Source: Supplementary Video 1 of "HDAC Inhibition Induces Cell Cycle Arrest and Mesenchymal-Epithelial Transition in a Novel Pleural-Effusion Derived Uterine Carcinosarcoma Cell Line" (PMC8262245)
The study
The authors established a tumour cell line, PF338, from the malignant pleural effusion of a 59-year-old patient with progressing uterine carcinosarcoma. They characterise its tissue of origin, mutations and growth in culture, and test its response to chemotherapy and targeted drugs.

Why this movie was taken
It is part of the basic description of the line, showing PF338 cells in 2D culture with no drug treatment described. Cells were plated in a 24-well plate and filmed by inverted phase-contrast microscopy in CO2-independent medium with 10% serum. There is no fluorescent marker; the image is greyscale and a single field. The date and clock are printed at lower left, from 2018 01 06 02:42 to 2018 01 08 03:09, about 48.5 h. Images were stated to be taken every 5 min; the file's 290 frames work out at about 10 min apart. No scale bar is given.

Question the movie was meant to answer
How do PF338 cells grow in culture over two days, and what shapes and arrangements do they take?

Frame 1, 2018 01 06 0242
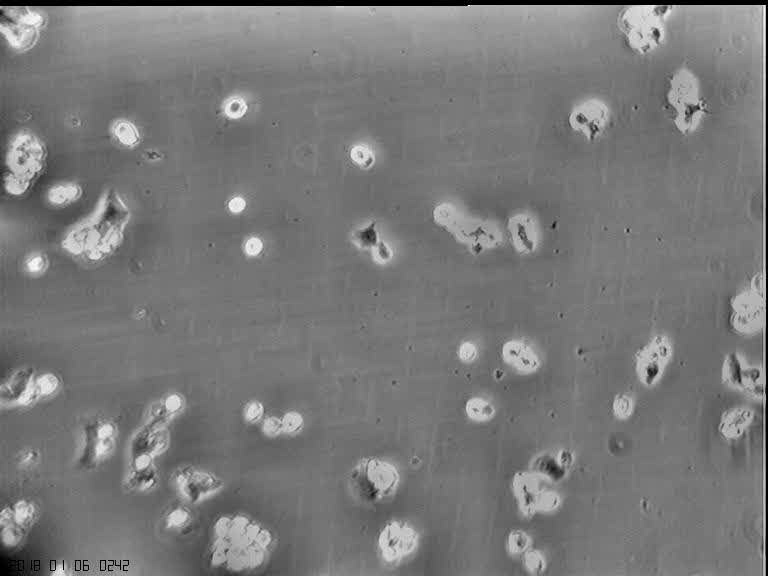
PF338 cells come from a uterine carcinosarcoma, a tumour with carcinoma-like and sarcoma-like components, often explained as carcinoma cells that have shifted toward a mesenchymal state. These cells had been living in pleural fluid, where tumour cells commonly survive unattached or in small clumps held together by cell-cell adhesion. On plastic, a cell must engage the substrate through integrins, then use actin to spread, crawl and divide, so each cell balances holding on to its neighbours against holding on to the dish. With no drug described, the movie follows that balance and the line's growth for two days.

At the start the culture is sparse and mostly poorly spread. Many cells are compact and phase-bright, as thick, rounded cells are, and sit singly, in pairs or in grape-like clusters with visible cell outlines. A minority have flattened into darker, angular shapes; one clump bears a thin, fan-like extension, so substrate adhesion has begun there while its partners stay rounded and bunched. This probably reflects recent plating, though weak adhesion may be typical of the line. One frame cannot separate rounded living cells from mitotic or dying ones, nor show whether clusters arose by division, aggregation or incomplete dissociation before plating.

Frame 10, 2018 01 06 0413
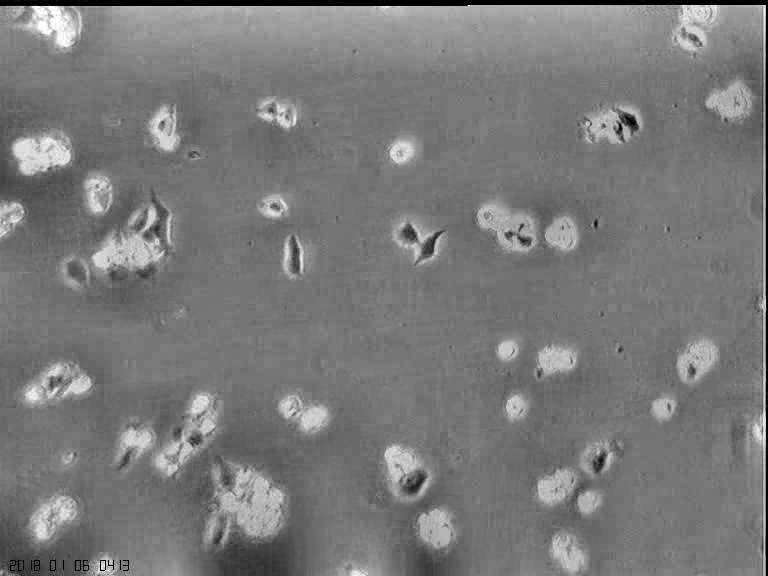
PF338 cells are beginning to grip the dish, which supports recent plating: several round cells that might have been dying or mitotic were alive and ready to spread. One bright single cell roughens by 0301 and is a flat spindle by 0323, while its near neighbour stays round until about 0403 and then starts to flatten. The rounded partner in the central pair becomes angular, with pointed ends. Such quick changes probably reflect new integrin contacts and actin-driven protrusion, with each cell starting at its own time.

Proliferation has probably begun too. The uppermost single cell is slightly spread at 0252 to 0301, rounds up by 0323, is two-lobed by 0343 and forms two flattening bodies by 0413. Rounding, then splitting, then re-spreading within an hour is most simply a mitosis, though a stacked pair sliding apart cannot be excluded.

Cell-cell adhesion is also being renegotiated. Near the bottom, a small group and a single cell join the large cluster, so clusters can grow by aggregation. Elsewhere a small group touches the fan-bearing clump and then separates, and a rounded cell leaves a cluster at lower right. The shared displacement of all cells is field drift, not migration.

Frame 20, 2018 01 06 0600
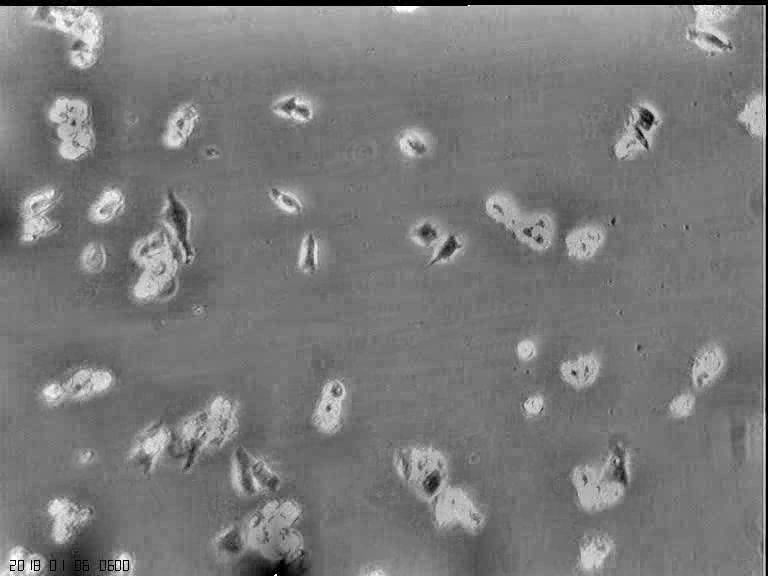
PF338 cells are now joining one another more visibly than they are spreading, so their clusters grow by aggregation. The two clumps below centre make contact between 0433 and 0443 and stay joined. At lower right, a cluster, a single round cell and a dark, flattened cell become one group by 0600. A nearby loose pair has pulled into a compact unit, probably through actomyosin tension across new cell-cell contacts.

Grip on the dish is reversible. A flattened cell beside the fan-bearing clump rounds up by 0503, then looks flatter by 0600 without producing two daughters, so this was probably lost adhesion rather than a completed mitosis. The fan-bearing cell has narrowed into a long spindle along its clump, while a round single cell above centre starts to elongate. Cohesion also fails locally: between 0534 and 0600, flattened cells separate from the large bottom cluster. I see no certain division.

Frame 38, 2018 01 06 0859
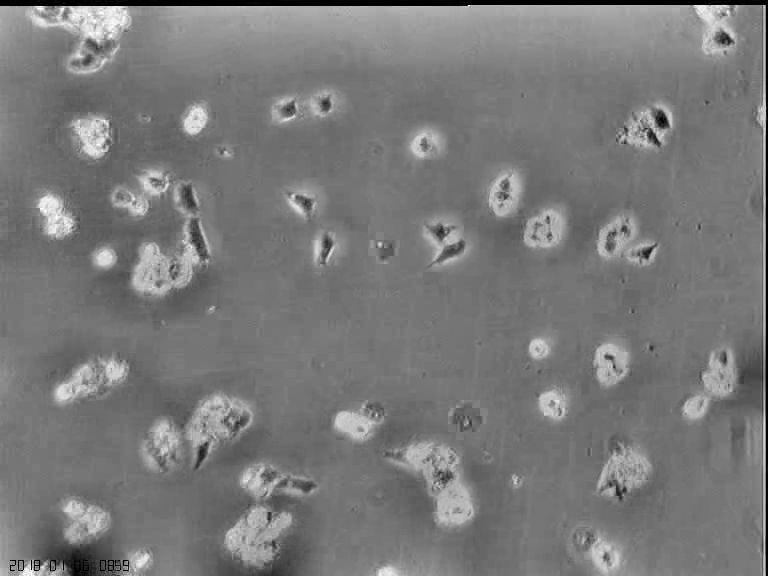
PF338 cells are now proliferating on the dish: the long spindle beside the fan-bearing clump gives the clearest division so far. Still flat at 0649, it has rounded up by 0659 with thin tails marking its former ends. It forms two bodies by about 0719, and these re-flatten as two cells end to end by 0759. Unlike the earlier rounding without daughters, this is the mitotic sequence: the cell loosens its adhesions, its cortex stiffens, and the daughters spread again. They lie along the mother's long axis; in other adherent cells, edge retraction and retraction fibres during rounding help orient the spindle this way (PMC4910015).

The two upper bodies that came from one round cell crawl apart by about 0749 and flatten separately, as expected if they are sisters whose contact was weak.

Cohesion stays local and reversible. The two joined groups right of centre separate by 0659, and the neighbouring group puts out a flattened cell at its edge by 0859. Meanwhile, the four-lobed cluster at upper left draws into a compact ball, as if cell-cell tension there outweighs grip on the dish.

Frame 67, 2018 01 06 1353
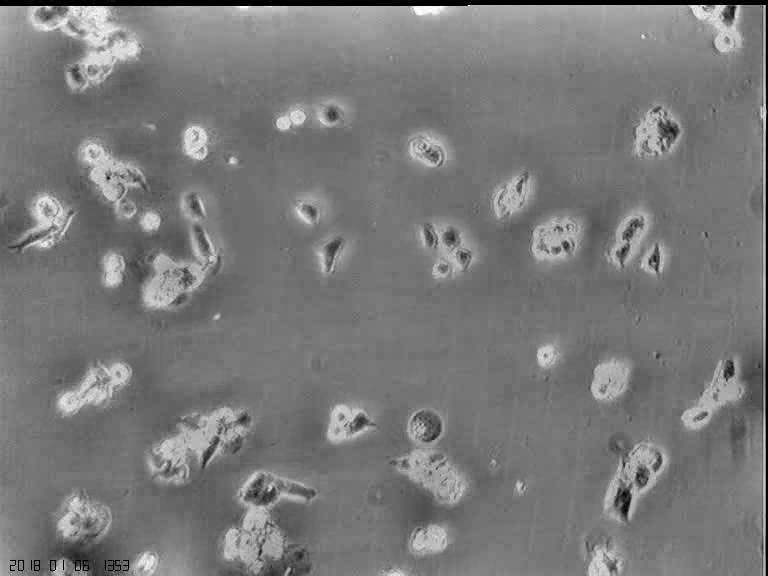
PF338 cells are now dividing at several sites, so growth no longer rests on isolated mitoses. The flat central pair becomes four cells: one partner rounds by 1013 and is two bodies by about 1043, which flatten within another ten minutes; the other rounds around 1123, is two bodies by about 1143, and both its daughters are flat by 1313. Division about 60 to 70 minutes apart suggests sisters with similar cell cycles, though their ancestry was not filmed. Above centre, one of the two separated upper cells rounds by 1323 and is two small, bright bodies by 1343, about ten hours after it and its partner arose from a single round cell.

Clusters still grow by capture as well. A single round cell joins the small cluster right of centre between 1043 and 1123, and the two groups at lower left have fused by 1353. Conversely, the large lower-central cluster sheds its lower lobe by 1213. The compact ball at upper left recruits flattened neighbours and opens into an elongated group, so its compaction was reversible. At the left edge, a rounded group sends out a long spindle by 1303, regaining grip without fully breaking cohesion.

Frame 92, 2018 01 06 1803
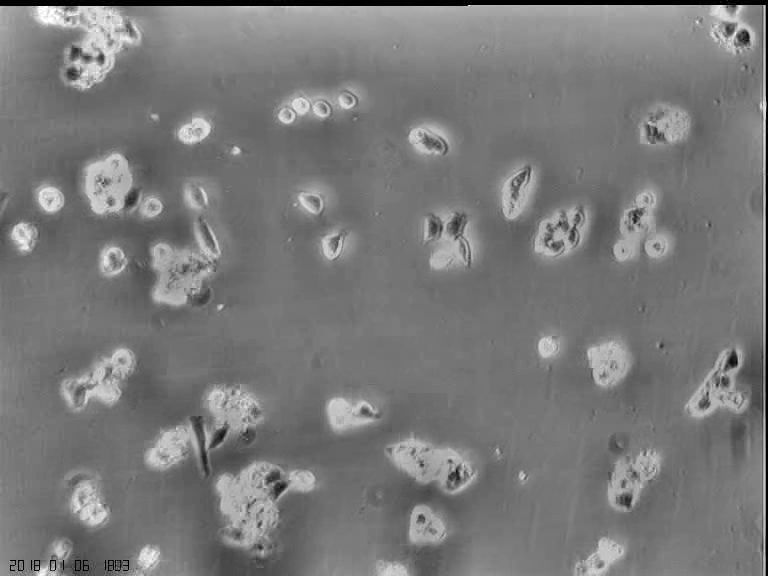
PF338 growth is again paired: the second of the separated upper cells rounds by 1403 and forms two bright bodies by 1423, about 40 minutes after its partner, confirming cytokinesis there. Because both cells came from one round cell early on, the close timing fits sisters with similar cell cycles. The four daughters lie in a row by 1513 and stay mostly rounded. In the central four, the upper two stay flat while one of the lower two draws up into a bright body from about 1543, so cells born together can differ in grip.

Another mitosis probably starts on the long arm of the lower-central cluster: its outer cell, still flat at 1743, is a round ball at 1753 and two-lobed by 1803.

Adhesion to the dish remains reversible. At the left edge, the long spindle reaches the upper-left cluster by 1553, then collapses by 1653, leaving two separate round cells; probably its contacts failed under its own contractile tension. Two round cells below that cluster flatten by 1433, then close up to it as it compacts into a lobed ball; the outer one is round again by 1803. The lower-left group opens around dark, flattened cells.

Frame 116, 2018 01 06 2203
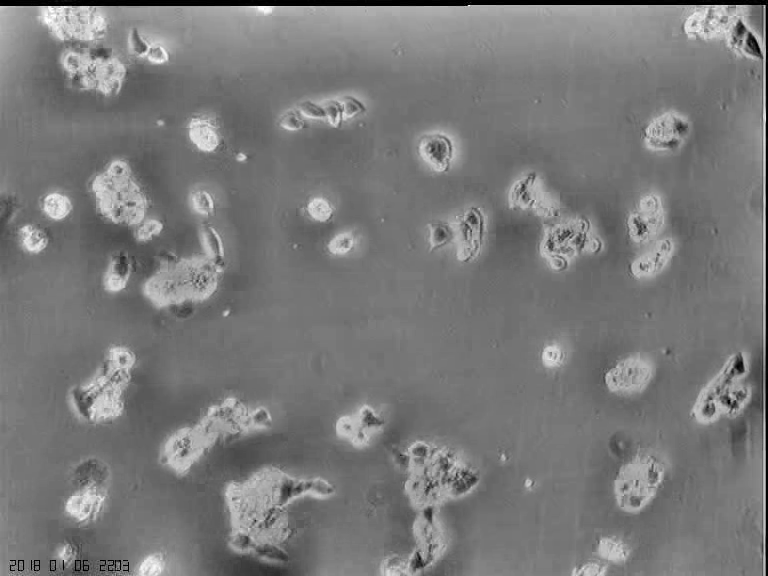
PF338 cells are building larger groups from smaller ones, with individual cells acting as bridges. At lower left, a dark, elongated cell lies between two clumps. The clumps connect by 2003 and draw into one elongated group by 2203, probably pulled together by actomyosin tension across new cell-cell contacts. Below centre, two clusters become linked by a chain of cells between 2123 and 2203, and at right the long cell above a cluster shortens, spreads and touches it.

Division adds cells without breaking contact. The two-lobed ball at the end of the lower-central arm separates and flattens by 1853, so the arm re-forms from two daughters: the rounding at 1753 was mitotic, not a failed protrusion. The four upper daughters, last seen rounded, begin flattening by 1923 and form a touching chain by 2203.

Contacts and grip remain reversible. A bright two-lobed unit at upper left separates into two round cells by 1923, then rejoins by 2123. One formerly angular cell near centre rounds into a bright ball by 2203; without daughters yet, mitosis, adhesion loss and the start of death all remain possible.

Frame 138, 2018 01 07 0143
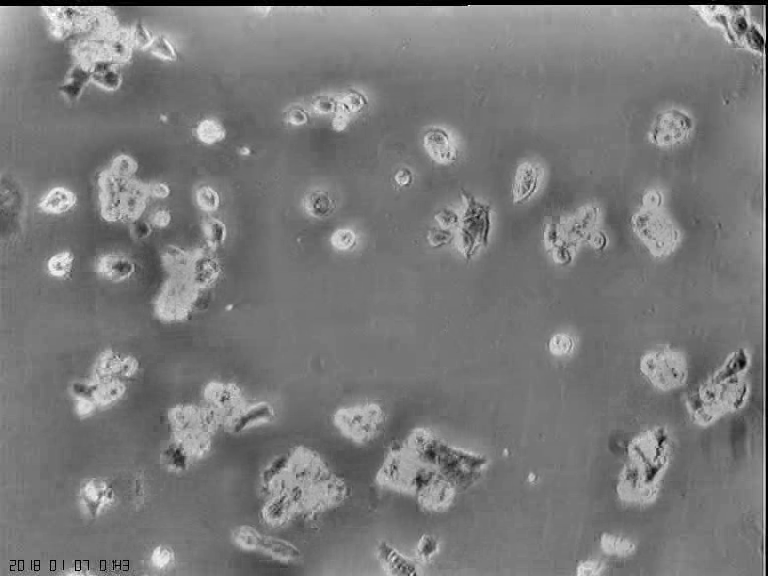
PF338 cells born in the last round of divisions are dividing again. In the central group, one daughter rounds at about 2223, is two-lobed by 2243 and gives two cells that are separate by 2303, about 12 hours after its own birth; on the group's other side a second member appears to do the same. Of the four upper daughters, one rounds by 0043 and is two-lobed by 0103, while another has begun rounding by 0143. Their rounding is therefore mitotic rather than a failure to hold the dish.

One cell takes another course. The lone cell near centre that rounded at 2203 forms no daughters; from about 2313 it loses its phase brightness and turns into a dim, granular ball, so it is probably dying. Its neighbour also stays round but bright.

Clusters meanwhile behave as contractile tissues. Below centre, the cell chain shortens from 2203 and is absorbed by 2353, leaving a compact group whose edge cells then spread. The lower-central cluster withdraws its arm by 2353 and sheds a flat, elongated pair beneath it. Two groups at far right fuse by 2313 and the linked groups right of centre part by 2243. This fits actomyosin tension across contacts, winning only where those contacts outlast grip.

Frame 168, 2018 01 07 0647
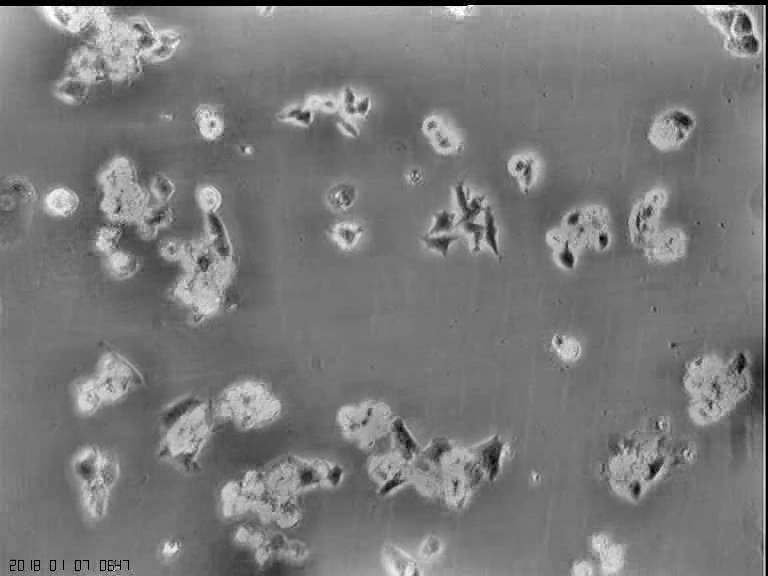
PF338 upper daughters complete a second round of division almost together. The first was two-lobed before this interval; a second is two bodies by about 0207, and the remaining two round and split by 0217. By about 0247 the daughters start to flatten, and by 0647 most are dark and angular in one loose chain of about eight cells where there were four. Born around 1343 and 1423, these cells took roughly 11 to 12 hours to divide. Near-synchrony within one family suggests inherited cell-cycle timing, and their rounding was mitotic.

Spreading follows division in the central group too, which opens from a tight patch into star-like cells with pointed ends, as if integrin-based traction now outweighs cell-cell tension there. The dim, granular cell beside it does not re-spread, as expected of a dead cell.

In the large group below centre, spread edge cells extend pointed protrusions; one bridges to the smaller neighbour by 0647. Two groups at far right fuse by 0417, but those right of centre touch only briefly around 0327. The lower-left group narrows between its two lobes as flat cells spread along one, probably straining the junction.

The pair shed beneath the lower-central cluster becomes several rounded lobes; division, rounding or added cells could explain this.

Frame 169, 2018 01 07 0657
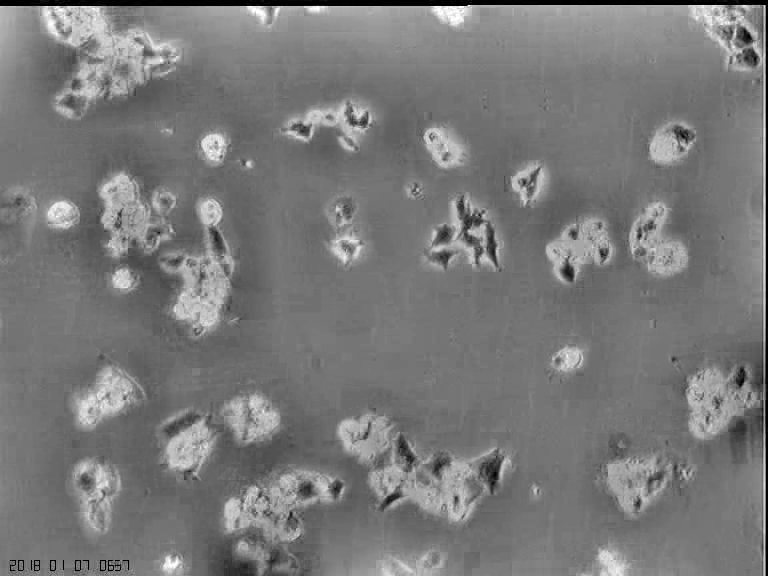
PF338 cell-cell contact has just failed in the lower-left group, where the previous interval had left its two lobes joined only by a narrow neck. By 0657 clear substrate separates them, and the right lobe has lost its tapered end and become more compact. This fits recoil after a stretched junction gives way: spread cells anchor the left lobe to the dish, and actomyosin tension probably pulled the lobes apart faster than the contact could be reinforced. Breakage within about 10 minutes supports the earlier reading of a strained junction, although the whole field also jolts at this step, so a mechanical knock may have helped.

Nearby, adhesion moves the other way. A small round cell on the shoulder of the left-hand cluster has flattened into a dark, elongated shape while staying attached, and a round cell below the neighbouring cluster now appears to touch it. The small unit above the central-right groups now looks like two cells, a round one lying against a darker, sharpening spindle. The central star-like cells and upper daughters remain spread, and I see no division.

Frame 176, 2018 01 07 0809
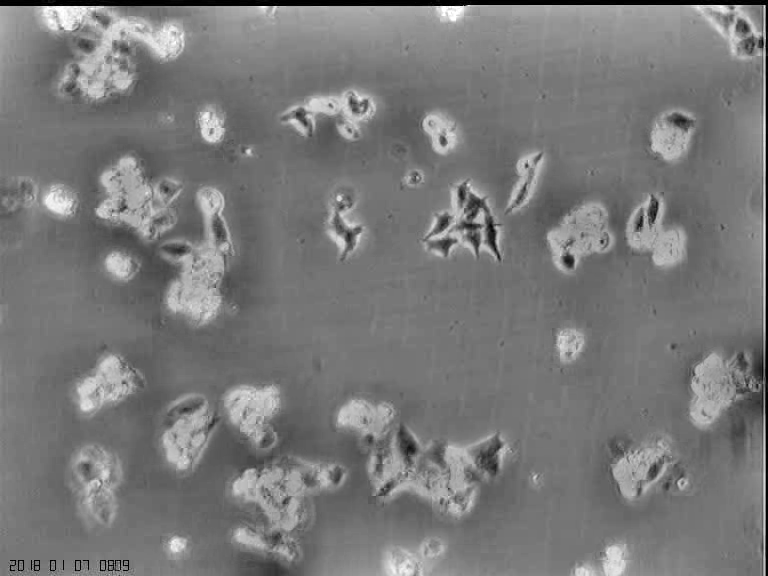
PF338 cells keep spreading, each settling its own balance between substrate grip and cohesion. In the two-cell unit above the central-right groups, one cell draws out from a short spindle into a long one while its rounded partner rides near the upper end; the lower tip comes close to the star-like central group, although no contact is clear. Near centre, the cell that had stayed round since the evening opens by about 0749 into an irregular, star-like shape, so its long rounding was reversible. Its granular neighbour stays round and unspread, as expected of a dead cell. In the far-right group, upper cells flatten into dark, elongated forms while their partners stay rounded and attached.

The broken lower-left junction has not re-formed. The left lobe extends a thin, dark process toward its former partner by 0739, whereas the right lobe rounds up, then by 0809 has a rounded cell jutting from its far side. The round cell below the left-hand cluster is clearly separate, so its apparent contact did not last.

Some grip is lost: the angular arm at upper left becomes a rounded lobe, and some upper daughters look rounder. I see no certain division.

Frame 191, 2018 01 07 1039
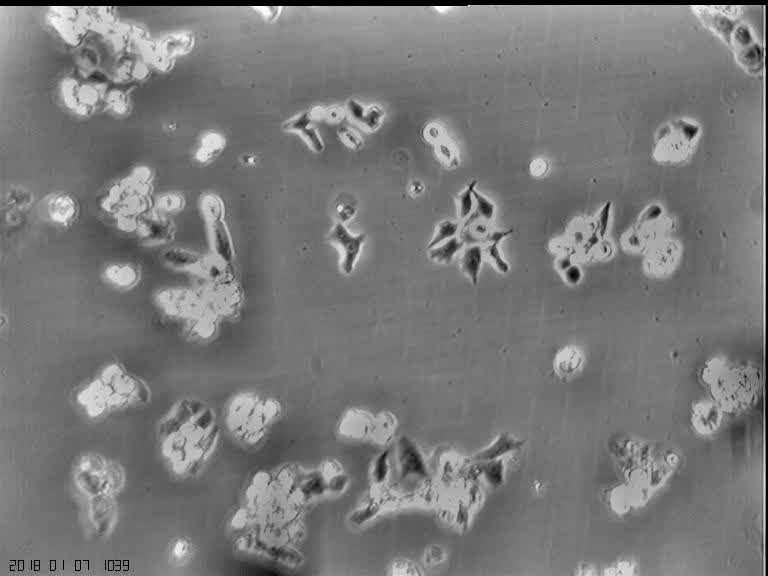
PF338 cells are still both seeding and leaving groups. The two-cell unit above the central-right groups stretches apart from about 0829, stays joined by a thin thread until 0849 and is in two by 0859: the lower cell touches the star-like central group and is absorbed by 0949, while the upper one is left behind as a round single cell. No mitotic rounding came first, so this is a pair pulling apart rather than a division. A rounded cell sits inside the star by 1039, probably the recruit.

Cohesion also recovers shed cells: the group beneath the lower-central cluster rejoins it by about 0919, with flat cells now along its base.

Grip keeps switching. The dark, angular cell on the left-hand cluster's shoulder becomes round and bright by 1019 without detaching; mitotic entry or adhesion loss could explain this, and no daughters are visible. In contrast, the group right of centre pushes out a dark, pointed cell from about 0919, and some upper daughters spread again as dark spindles.

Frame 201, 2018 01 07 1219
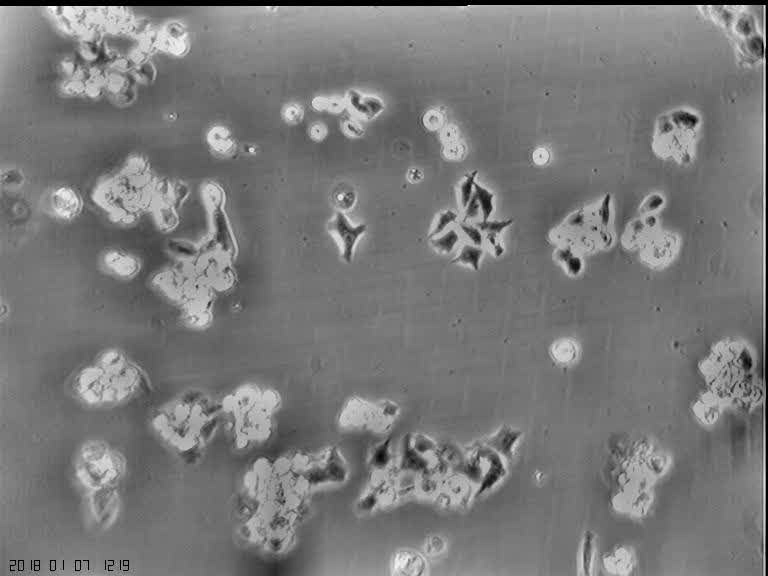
PF338 cells are rebuilding contacts while giving up grip elsewhere. The two lower-left lobes, apart since their junction broke, touch around 1109, part again by 1129, and are linked by a dark, stretched cell at 1219. Repeated touching before a bridge forms suggests that a contact lasts only if adhesion is reinforced faster than tension pulls it open.

Two spindle-shaped upper daughters round up between about 1109 and 1159 and become separate bright cells. Mitotic entry or adhesion loss could explain this; neither has divided. Nearby, the lower cell of a bright pair rounds by 1109, then forms a two-lobed body by 1129 that persists, so it probably divided, though the daughters have not spread.

Within the central star, the rounded cell seen at 1039 is no longer visible and a dark, angular cell occupies its place, as expected if the recruit has spread among its neighbours. The flat cells under the lower-central cluster are largely replaced by rounded lobes by 1219, while its side arm spreads.

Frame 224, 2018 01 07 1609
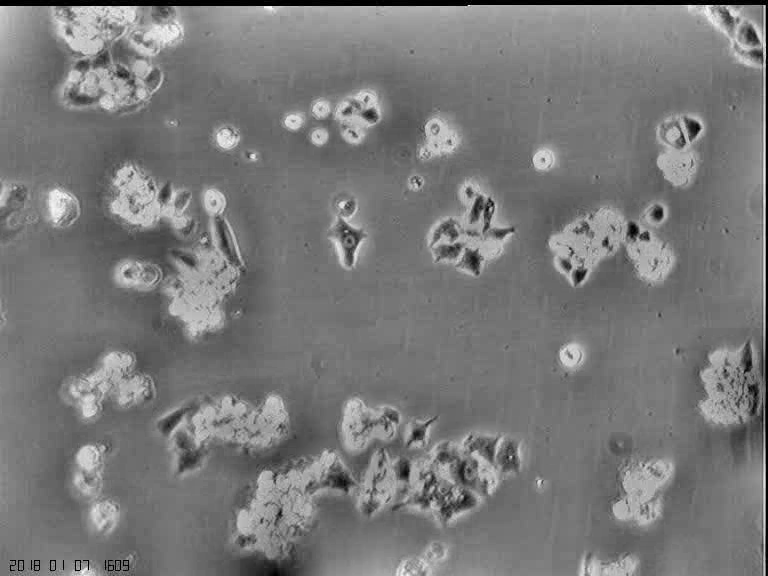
PF338 cells now make their lower-left contact hold: the stretched cell bridging the two lobes shortens, the gap closes by 1339, and the lobes remain one elongated cluster through 1609. Cells at its far end spread into dark, angular shapes while the old junction stays packed, so grip at one end no longer pulls the group apart. Cadherin-type adhesion probably strengthened as the contact widened, sharing tension among more cells.

The large lower group does the opposite. Its flat, pointed upper cells shrink back after 1219, and by about 1309 clear substrate separates its left third from the rest; thin processes cross the gap from about 1509, and a dark cell lies in it by 1549. A pointed cell emerges from the same group by 1419 and sits as a star between it and its small neighbour, while the lower-central arm comes close. The groups right of centre touch from about 1339 and appear joined through a dark cell by 1609.

Two bright sisters in the upper chain part by about 1329: one stays round and alone while the other remains with the group. The two-lobed body formed at 1129 instead keeps its daughters together with their old partner, so division does not by itself decide whether cells stay attached. At lower left, a two-part unit separates by 1609.

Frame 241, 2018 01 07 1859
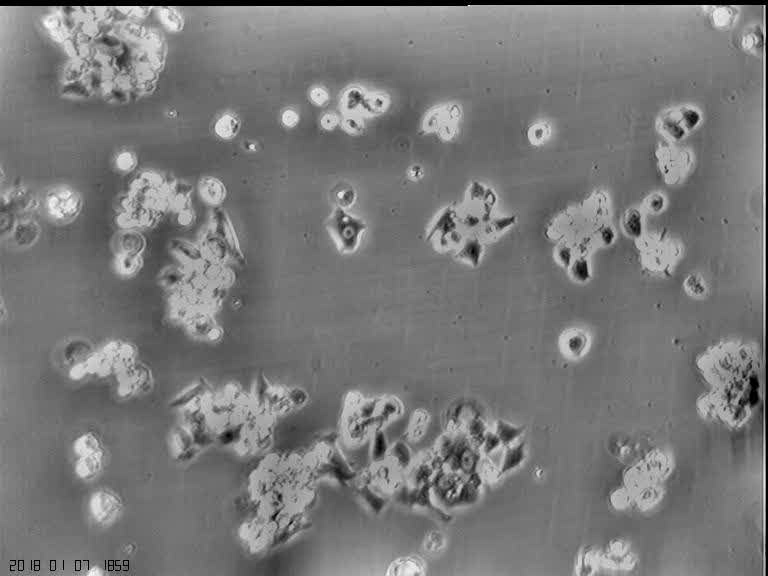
PF338 cells at group edges are dividing again and re-spreading in place. On the large lower group, a flat edge cell rounds at 1639, is two cells by 1659 and both are angular and attached by 1719. A flat cell on the central star rounds by 1839 and shows two small dark-centred bodies by 1909. The star-shaped bridge cell rounds at 1809, becomes an oval with a dark central band by 1839 and looks two-part by 1859, so it is probably dividing too.

Groups also consolidate, but their bridges differ in strength. At upper left, two lobes draw into one broad, rounded mass. Below centre, a dark cell links the small neighbour to the large group from about 1739, and the lower-central arm now appears to touch that group. Right of centre, the junction made through a dark cell fails between 1759 and 1839: the left group compacts while the dark cell stays with its partner. That contact probably gave way to tension, whereas the lower-left cluster stays intact even as its far-end cells shorten.

Elongated cells at the upper-right corner round up; mitotic entry or adhesion loss fits. The left-hand cluster sheds a round cell between 1739 and 1839. A granular round body appears near the right-hand groups by 1859, possibly floating.

